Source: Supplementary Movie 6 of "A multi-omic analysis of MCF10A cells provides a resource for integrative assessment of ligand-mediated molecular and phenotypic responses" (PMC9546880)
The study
The authors treat MCF10A cells, a non-transformed human mammary epithelial line, with a panel of ligands (EGF, HGF, OSM, and BMP2, IFNG or TGFB each combined with EGF) or with PBS, and measure molecular and cellular responses over 48 h.

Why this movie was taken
It is one of seven live-imaging movies, one per condition. The label in the frames reads BMP2 + EGF (the supplement's list says "BMP2+TGFB", probably a misprint). Cells were plated on collagen-1, kept 18 h in medium without EGF and insulin, then given 20 ng/ml BMP2 and 10 ng/ml EGF at 0 h. Single panel, greyscale phase contrast with no fluorescent marker; IncuCyte FLR, 10X objective. One image every 30 min for 48 h (97 frames), with a clock in hours at lower right. No scale bar is given.

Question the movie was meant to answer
How do the number, shape, arrangement and movement of the cells behave over 48 h in BMP2 plus EGF?

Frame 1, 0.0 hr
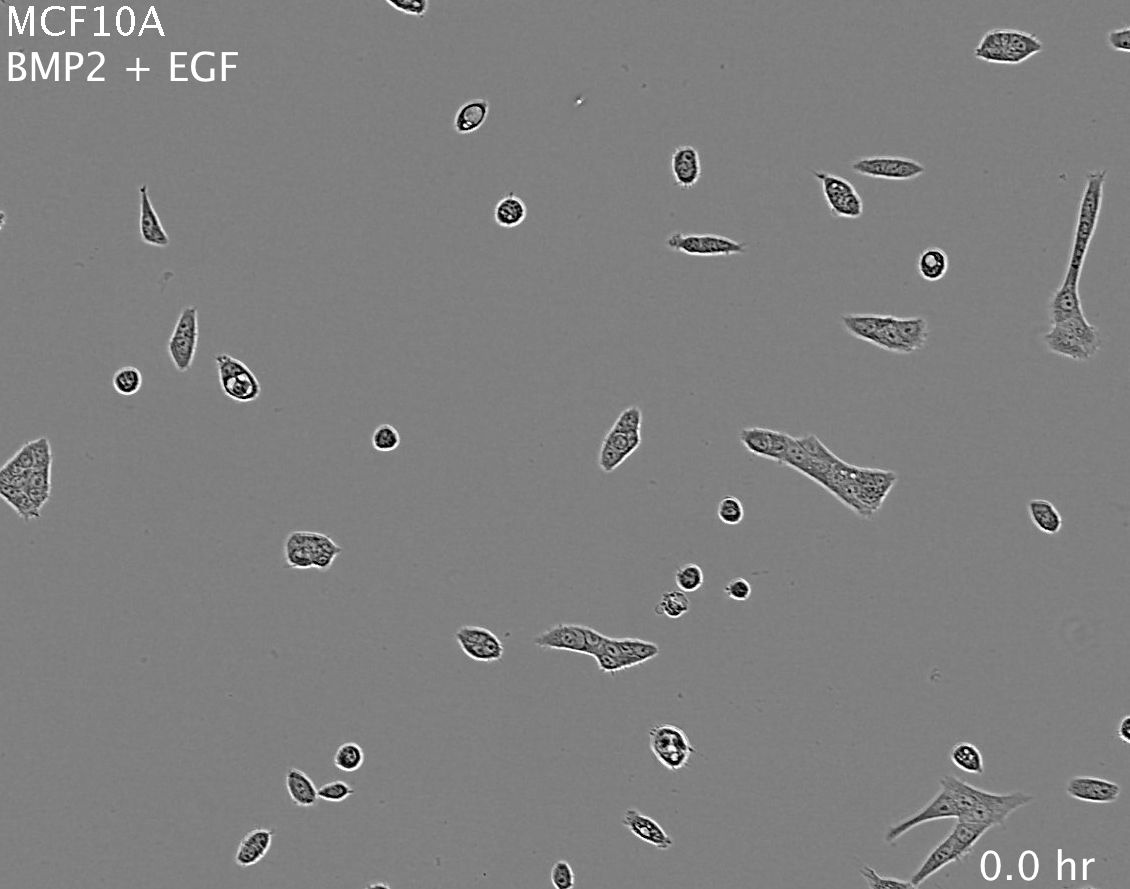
These are human mammary epithelial cells that depend on growth factors. They grip collagen-1 through integrins and hold their neighbours through cadherin junctions. In MCF10A cells, EGF activates EGFR, and signalling through ERK and PI3K drives ruffling, migration, survival and entry into the cell cycle. BMP2 acts through serine/threonine kinase receptors and SMAD1/5/8 to change transcription, including ID genes, over a slower time course. The movie asks how cells behave when both inputs arrive together. Because EGF is always present here, BMP2's own share can only be judged against the EGF-alone movie.

At ligand addition the population looks starved and quiet. Most cells are small and compact, alone or in islands of two to about six, with smooth edges and few broad lamellipodia, as expected when 18 h without EGF and insulin has left little drive for Rac-dependent protrusion. Many single cells are round with bright phase halos, so they are thick and weakly spread; a still cannot separate poor adhesion from mitosis, though mitosis is unlikely to explain so many in starved cells. One lumpy, blebbed cell is probably dying, and several carry large vacuole-like inclusions. Cells in a few larger groups are flatter and drawn out, joined side by side, so cell–cell adhesion persists without EGF and neighbours may help cells stay spread.

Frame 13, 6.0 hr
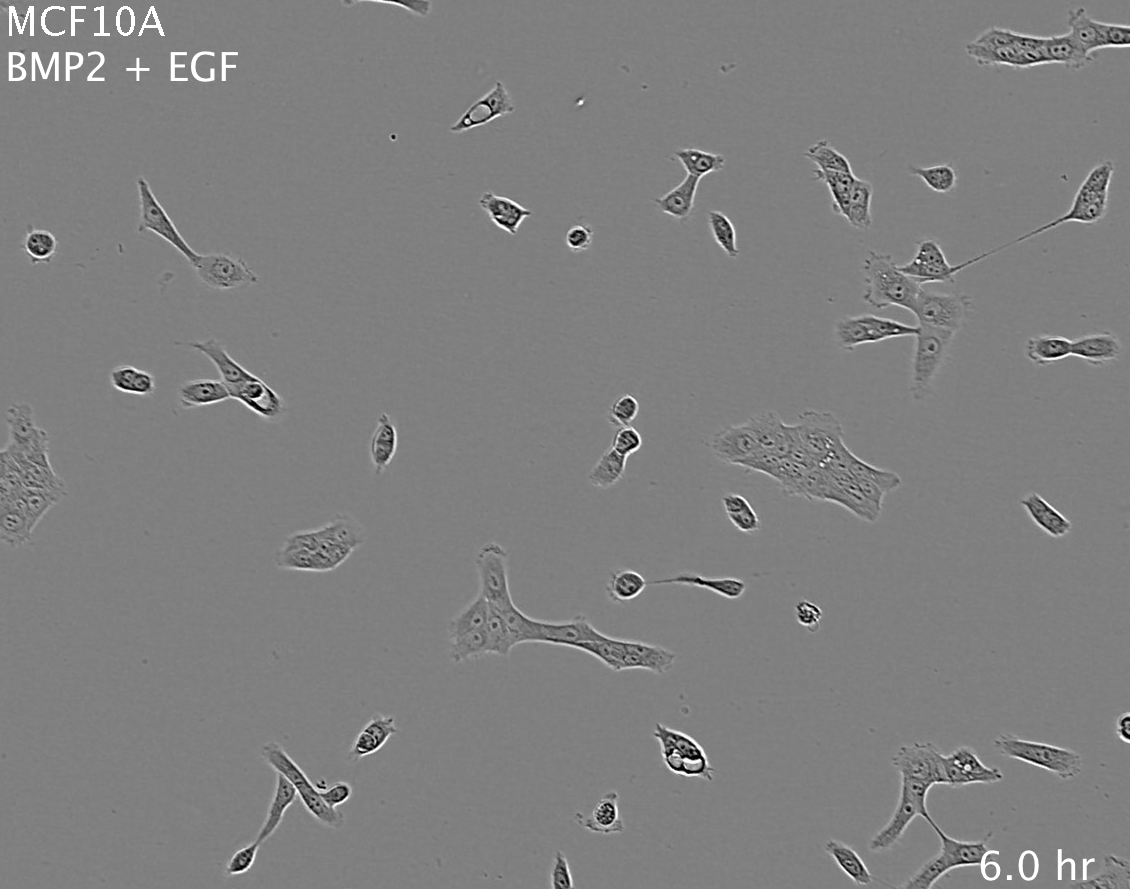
The cells have left their starved state and begun to spread and migrate, as expected once EGFR signalling restores Rac-driven actin protrusion and integrin adhesion turnover. Small ruffles appear at some island edges within 1 h, but most shape change comes after 2–3 h. EGFR signals within minutes in other work, so the lag probably reflects rebuilding adhesions and new gene expression.

Several round cells flatten or elongate, supporting weak spreading over mitosis as the reason for their shape; a couple now look like doublets, possibly by division. The largest island widens into a thin, ruffle-edged sheet. It covers about half as much area again by 6 h, with the gain quickening after 4 h, probably more by spreading than by proliferation.

Contacts are both made and broken. A pair joins the end of a nearby chain, while one spindle-shaped doublet pulls apart on a thin thread that is gone by 5 h. A cell leaving its column joins another island, still tethered to a former neighbour, so traction is outpacing junction release. BMP2's contribution cannot be separated here.

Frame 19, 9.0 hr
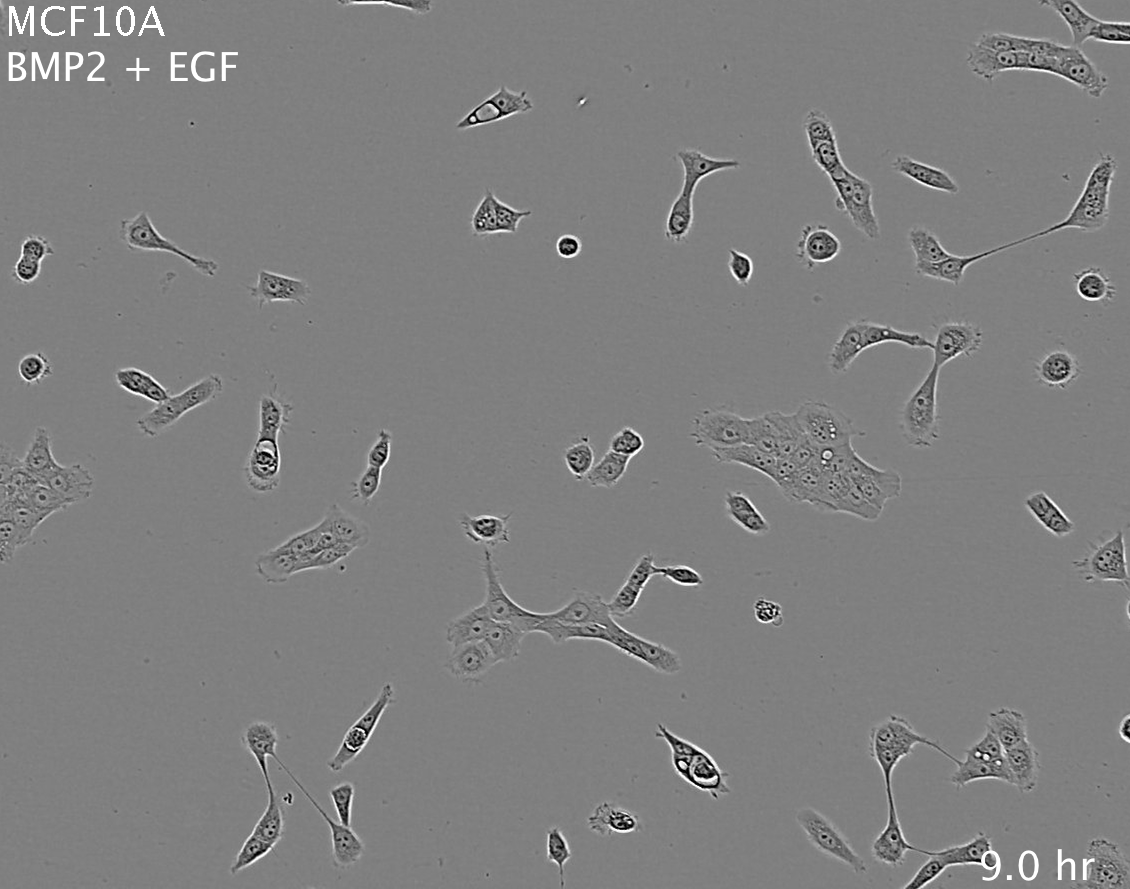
Scattering now dominates: cells pull harder on their contacts than the junctions can hold, as expected when EGFR signalling raises motility and contractility. The largest island keeps spreading, gaining about a quarter in area, but smaller groups break up. The top cell of the column stretches to a thin neck, tears free by 8 h and rounds up, leaving its former neighbour drawn to a point. Single cells leave two other groups and several pairs separate, though some threads persist. Many freed cells are round and spiky, probably recoiling on retraction fibres, so rounding here need not mean mitosis.

Divisions are now clear. A round, tethered cell becomes two daughters at 7 h; they spread and reach the nearby chain by 9 h. Another cell meets a group, rounds at 7.5 h, splits by 8 h, and its daughters flatten into that group. At least two more round cells divide, by 8 and 8.5 h. This seems early for cells leaving G0 at ligand addition, so these cells had probably escaped full G1 arrest. Division and re-contact thus rebuild groups while migration breaks them.

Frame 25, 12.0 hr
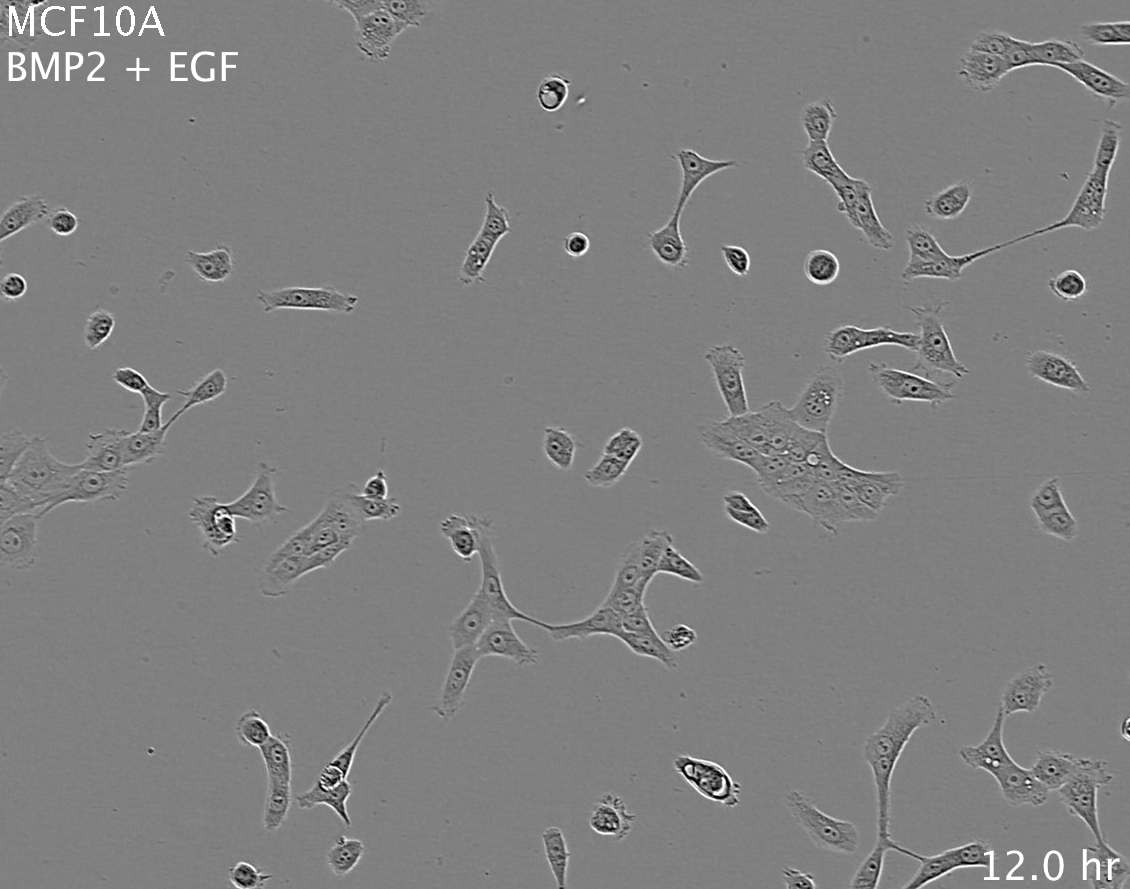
The cells now exchange partners more than they simply scatter, which tempers my earlier emphasis on scattering. Above the largest island, a stretched trio snaps between 9.5 and 10 h. One cell touches the tethered pair, stays about 1.5 h, then rejoins its old doublet. Another brushes the island's edge at 10 h and leaves by 10.5 h. New contacts therefore seem to be pulled apart before their cadherin junctions mature.

Older contacts can resist for hours: the long tether of that pair survives. The largest island gains about a fifth in area, partly because two edge cells polarise outward while still anchored behind, as leader-like cells do in other epithelia. The left-edge island extends into the neighbouring chain, so some contacts build larger networks.

Single cells switch between elongated and round within 30 min, faster than mitosis would explain and probably reflecting cycles of protrusion and actomyosin recoil. One smooth, bright cell may be entering mitosis, but I see no clear division.

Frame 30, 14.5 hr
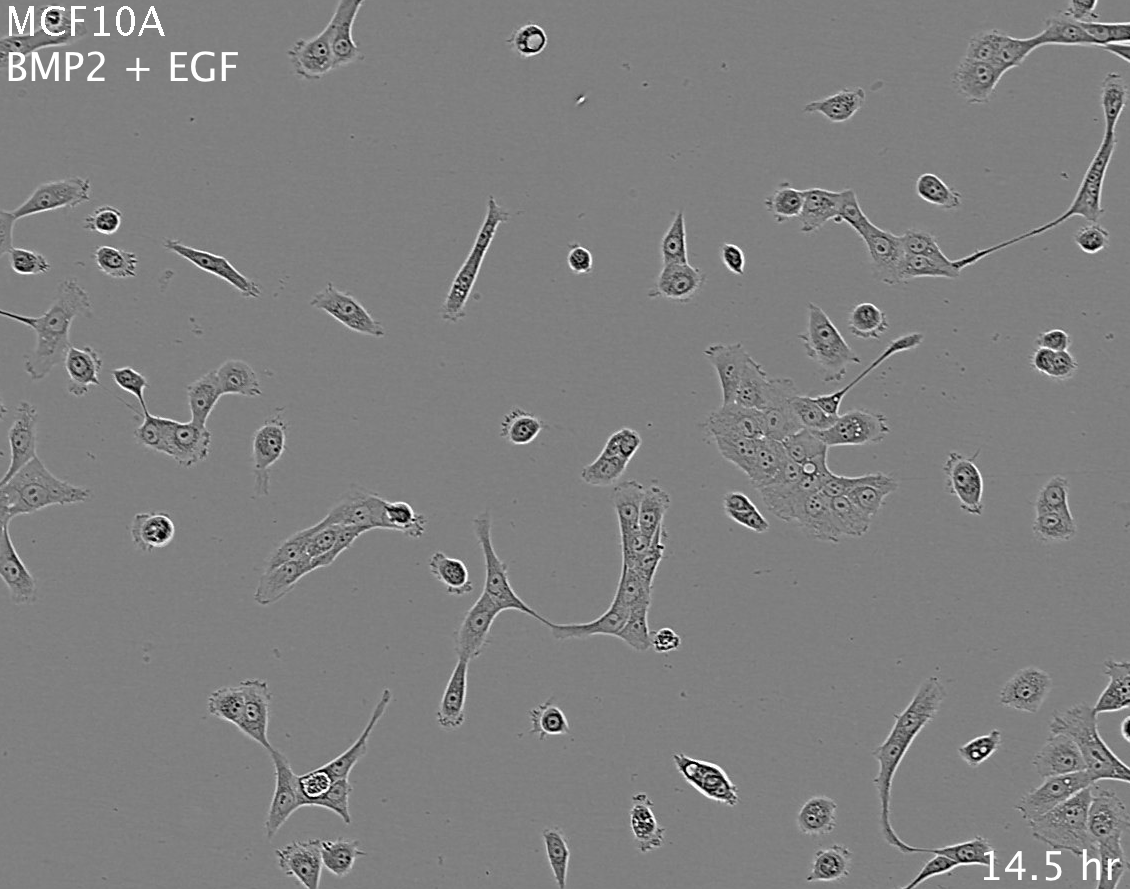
The population is proliferating more visibly: at least four cells divide in 2.5 h. The smooth, bright cell flagged earlier was indeed in mitosis, with two daughters by 12.5 h. Two single cells near the long tether round up and split by 13.5 and 14 h, and some of their daughters cluster. At 13–14 h after ligand, EGF-driven re-entry from deep G0 is possible but fast; these cells probably stopped in G1 only partly.

The largest island now grows by recruitment and division. A columnar edge cell rounds at 13 h, divides by 13.5 h, and its daughters spread back into the sheet, while a drawn-out doublet docks alongside, its tail still extended.

Contacts keep turning over. A single cell joins the tethered pair for about 1 h and leaves, whereas a chain fuses with that pair, and its tether survives. The left-edge network I described as growing has separated again. One cell pulls free of the central chain as a spindle, then rounds with spikes, supporting recoil after release.

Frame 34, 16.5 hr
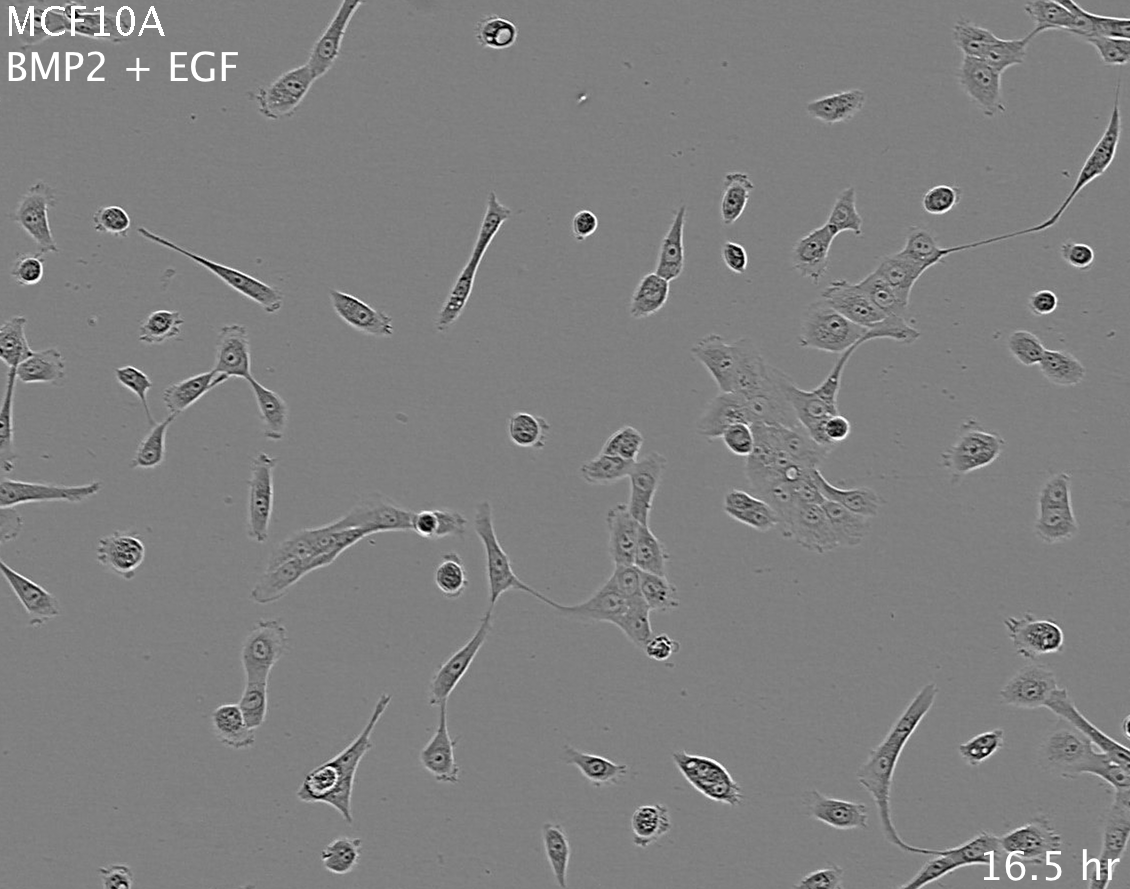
The cells are rewiring their network: long connections form where migrating cells meet and snap where traction pulls them apart. The doublet docked on the largest island captures two nearby cells at its extended tail by about 15.5 h. The tethered chain, shedding one cell and then a pair from its other end, reaches these cells by 16 h, so a continuous bridge now links the island to the surviving long tether. Cells relaying contact can therefore connect groups before the sheets themselves meet.

Elsewhere, a lower-left tether snaps after 16 h, and the bridging cell apparently recoils into the upper pair. The small left-hand chain unfolds, but its threads hold, probably as stretched cadherin contacts.

An outer island cell rounds at 15.5 h and apparently divides by 16 h; another rounded cell at the island's opposite edge may be entering mitosis. Near the left edge, two round cells touching at 15 h mimic a division, but one is an elongated cell that has rounded up, and they part by 15.5 h.

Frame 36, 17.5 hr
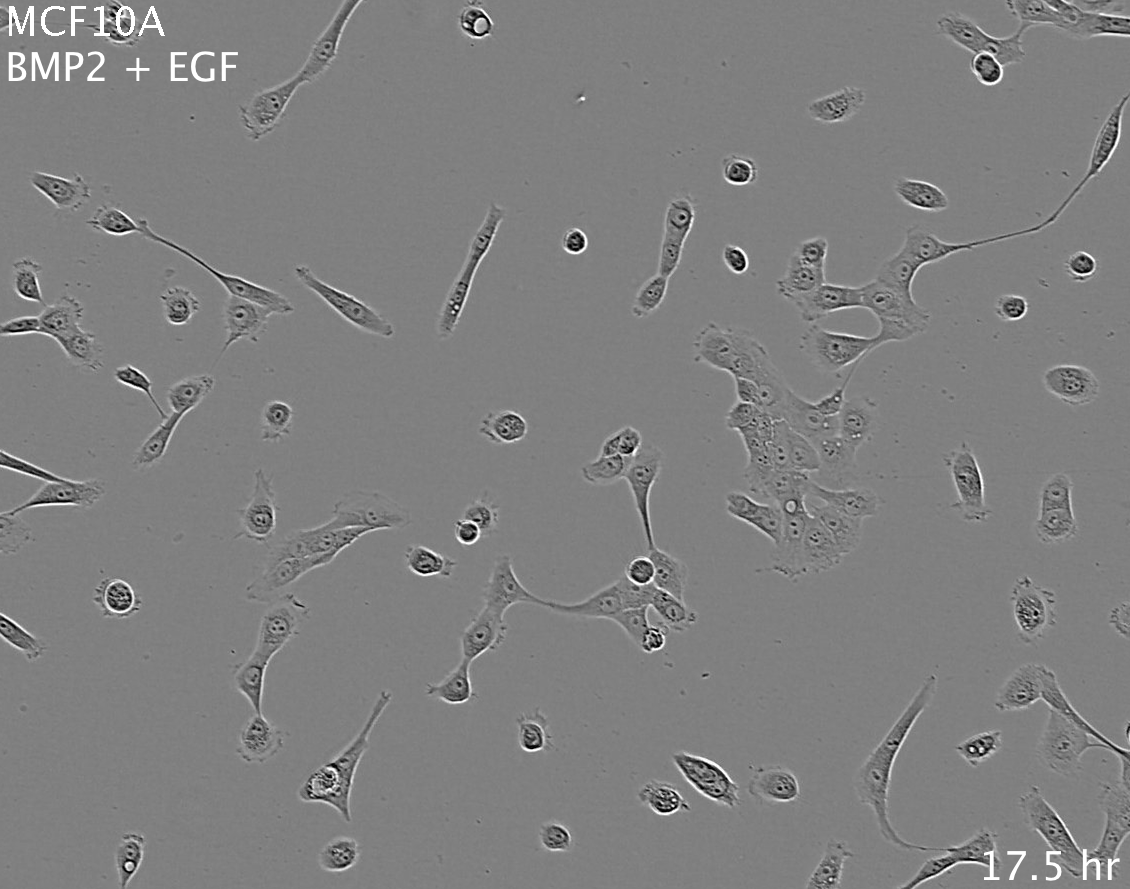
Proliferation is now remodelling the largest island from within. The cell rounded at its left edge appears to have divided by 17 h, when small round cells cluster there, perhaps from more than one division. By 17.5 h these have flattened into a crowded row, so mitotic cells release their spread shape but soon rebuild matrix and neighbour contacts. The round cell on the opposite edge also respreads, widening the sheet. In a nearby doublet the lower cell becomes two small daughters by 17 h, and all three line up as a chain.

The bridge to the tethered chain survives, but only as a thin thread. That chain captures the pair beside it by 17 h, probably through new cadherin contacts. In the central column, one cell withdraws and a round cell, probably that one, appears below, leaving its neighbour stretched to a narrow tail; mitosis or recoil could explain this. The left four-cell chain breaks: its apex cell joins a spindle whose tail meets another cell.

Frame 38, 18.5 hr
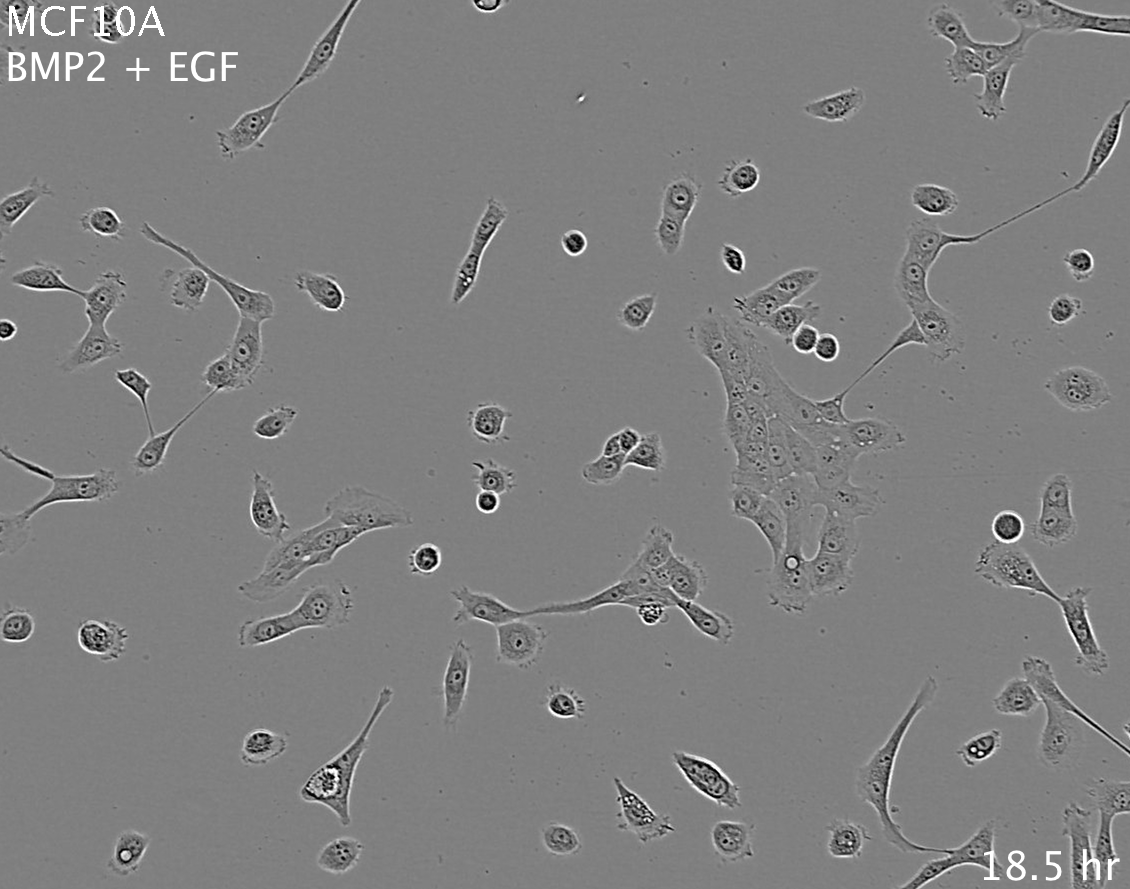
The chain above the largest island breaks apart while one of its cells divides. By 18 h three cells, apparently including the pair captured at 17 h, have separated, so that capture was brief. A cell beside them is round, and by 18.5 h it is two bright daughters. Mitotic rounding may have loosened this junction, but traction could have broken it first. The trio then nears the island's top edge, while the rest of the chain keeps its thread to the island and its long tether.

At the upper-right group, a round cell is replaced by two small cells by 18 h, so it probably divided.

Stretched contacts fail elsewhere: the central column's thread snaps after 18 h and the upper cell shortens into its cluster, as expected when tension is released. End cells also leave two chains.

The largest island advances at its lower edge while a cleft opens behind, so spreading there is probably outpacing cohesion.

